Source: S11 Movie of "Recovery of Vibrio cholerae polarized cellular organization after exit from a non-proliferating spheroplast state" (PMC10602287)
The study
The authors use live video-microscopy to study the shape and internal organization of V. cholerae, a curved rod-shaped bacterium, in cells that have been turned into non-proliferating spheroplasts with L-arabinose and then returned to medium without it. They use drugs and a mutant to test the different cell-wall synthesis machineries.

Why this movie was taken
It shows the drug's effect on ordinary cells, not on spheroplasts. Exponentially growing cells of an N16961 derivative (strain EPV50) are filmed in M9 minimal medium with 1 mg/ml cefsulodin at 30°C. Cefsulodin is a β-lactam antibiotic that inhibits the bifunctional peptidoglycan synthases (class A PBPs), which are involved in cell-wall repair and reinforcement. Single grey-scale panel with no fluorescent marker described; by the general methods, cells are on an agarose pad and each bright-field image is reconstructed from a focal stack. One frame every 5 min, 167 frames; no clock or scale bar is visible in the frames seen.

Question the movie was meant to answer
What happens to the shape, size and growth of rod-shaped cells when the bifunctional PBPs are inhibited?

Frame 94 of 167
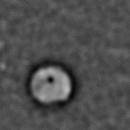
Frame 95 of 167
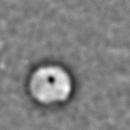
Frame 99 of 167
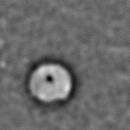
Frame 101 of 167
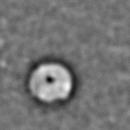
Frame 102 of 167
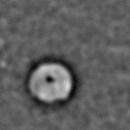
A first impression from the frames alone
A very dark internal spot condenses within about 15 minutes as the last rod trace disappears. Seen: at frame 91 there is only a dim patch and streak near the old rod. By frame 94 a compact spot as dark as the medium halo outside the cell sits at the streak's end, and it lasts to the end of the movie. Its timing and place suggest it forms from the merging of rod and bleb rather than by slow vacuole growth. Inference: fluid trapped between the hairpin arms and the bleb, either periplasm or outside medium, may have been squeezed into one pocket. If the pocket still opened on both faces, the cell would be ring-shaped with a hole through it. An inner-membrane vacuole or a dense inclusion remains possible. The earlier notes call it a vacuole or infolding but do not consider that the hairpin fold could have set up the enclosure.

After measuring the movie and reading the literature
Dark pocket appears suddenly in antibiotic-rounded bacterium
In one cholera bacterium that an antibiotic had turned into a ball, a small dark pocket appeared within about 15-20 minutes; similar pockets form in a drug-treated cell that never folded, so it is more likely an ordinary vacuole than liquid trapped by the fold, though its content was not labelled.

What could not be tested comes first. This movie has one cell, no membrane, periplasm or medium marker, and one frame per 5 minutes reconstructed from 32 planes. What the spot contains, and whether it is closed, is inference.

Under cefsulodin the curved V. cholerae rod folds into a hairpin, puts out one bleb and is absorbed into a rounded body. The first reader saw a very dark spot appear inside it and proposed that the fold had trapped fluid.

The spot is real. Its minimum falls from 102 to 11 grey levels between frames 91 and 94, matching the halo outside, while cell and background stay steady. The brightness jump at frame 95 comes later. Onset takes 15-20 minutes. By forward tracking its largest 3-frame rise is 0.53, against 0.21 and 0.19 for two later spots in the same cell and at most 0.18 for seven tracks in the S12 cell. The abruptness therefore stands for one spot in one cell, and a focus effect may contribute, since contrast also falls and recovers later.

The link to the fold is weak. The spot is 2.8 pixels from the old rod-bleb cleft, but 14-15% of the interior is at least as close. The cleft was last dark there at frames 60-62, and the site then looked like cytoplasm for about 2.5 hours. The dim patch in the old rod footprint does not become the spot; it remains about 10 pixels away to at least frame 107. The outline rounds smoothly.

The reader's refutation test can be partly run. The one clean control, a spheroplast under the same drug that never folds (S12), gains many dark spots. Dark spots or voids appear in all four other drug-treated movies opened, but S14 is crowded and S15 went from two lobes to one sphere, so these are weaker controls. A fold is not needed for such spots; whether it speeded this one is untested.

The best reading is a vacuole or membrane-bound pocket. Engulfed periplasm, marked with mCherry in S1, coincides with a dark bright-field indentation, so periplasmic fluid is plausible.

The paper shows such spots in Fig 2A without comment and describes S11 only as an expanding bleb. S1 and S2 Figs and S1 Table add nothing on this. The nearest paper, PMC7264237, already reports vacuoles in enlarging spheroplasts. What is left as new is one fast onset in one cell.

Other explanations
1. Fluid enclosed by the hairpin or rod-bleb seam (first reader), about 12%. For: after drift correction the spot is 2.8 px from the below-background upper cleft/halo of f60-62; 14-15% of the cell interior is as close or closer, so it is near but not significantly so. A faint streak leads to it at f91 and onset is abrupt. Against: the site is cell-bright for about 2.5 h between, the patch in the old rod footprint stays, and the unfolded S12 cell forms spots. The decisive test, dyes and faster imaging of folded versus straight cells, cannot be run here.

2. Ring-shaped cell with a through-hole, about 3%. For: the spot is as dark as the halo. Against: at f91-107 the lowest path to the outside stays at 0.49-0.72 of cell brightness and the spot fades and recovers. A single reconstructed image cannot exclude openings along z.

3. Dense storage inclusion, about 8%. For: nothing here excludes it directly, as contrast in the reconstructed image is not a refractive-index measurement. Against: comparable objects in S15 are smooth, round and growing.

4. Focus or stack-reconstruction effect, about 7%. For: the image is built from 32 planes, the onset is abrupt and contrast drops reversibly at f107-119, so part of the speed could be the object entering a more favourable plane. Against: cell, background and halo are steady at f91-94, and a tracked spot persists to f167.

Local infolding of the envelope (counted within the best explanation): for, two small nubs with a notch on the edge above the spot at f87-92; against, no dark channel connects them.

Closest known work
PMC7264237 (opened, passages), the nearest: vacuoles form during enlargement of bacterial spheroplasts/protoplasts under penicillin; Gram-negative L. amnigena gains more vacuoles as it enlarges. Same: pockets appear late and multiply in a growing wall-deficient cell. Differs: species, drug, no folded rod. Left as new: only the 15-20 min onset of one spot in one V. cholerae cell.

PMC7582836 (opened, passages): review; large protoplasts/spheroplasts have vacuoles.

PMC5123018 (opened, passages): Listeria L-form vesicles hold extracellular fluid after invagination. Same: outside fluid enclosed. Differs: Gram-positive stable L-form.

PMC4401780 (opened, passages): beta-lactam-treated V. cholerae bleb and absorb the rod poles; sphere periplasm condenses into one compartment that pushes the cytoplasm aside. Same species and process; no internal spot in passages read.

PMC7991099 (opened, passages): E. coli L-form conversion with large periplasm; no fold-made pocket in passages read.

PMC10602287 (source, opened): spotted cefsulodin spheroplast and engulfed periplasm in figures.

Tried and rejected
Display rescaling as the cause: rejected, the jump is at f95, after onset. Repeated frames: none. Drift: under 1 px. Condensation of the dim patch: rejected, it persists. Abrupt loss of the rod outline: not seen. Dark channel to outside: not found in projection. Outer-envelope ring as in S12: not evident after contrast stretch. Closeness to the old cleft: tested, 14-15% of interior as close. Backward tracks of a check (maximum 1.65 versus 0.87) jumped between spots and included the f95 rescaling; replaced by forward tracking in a check, which still ranks this spot fastest. S14 was viewed only: gaps between crowded cells confuse its dark spots.

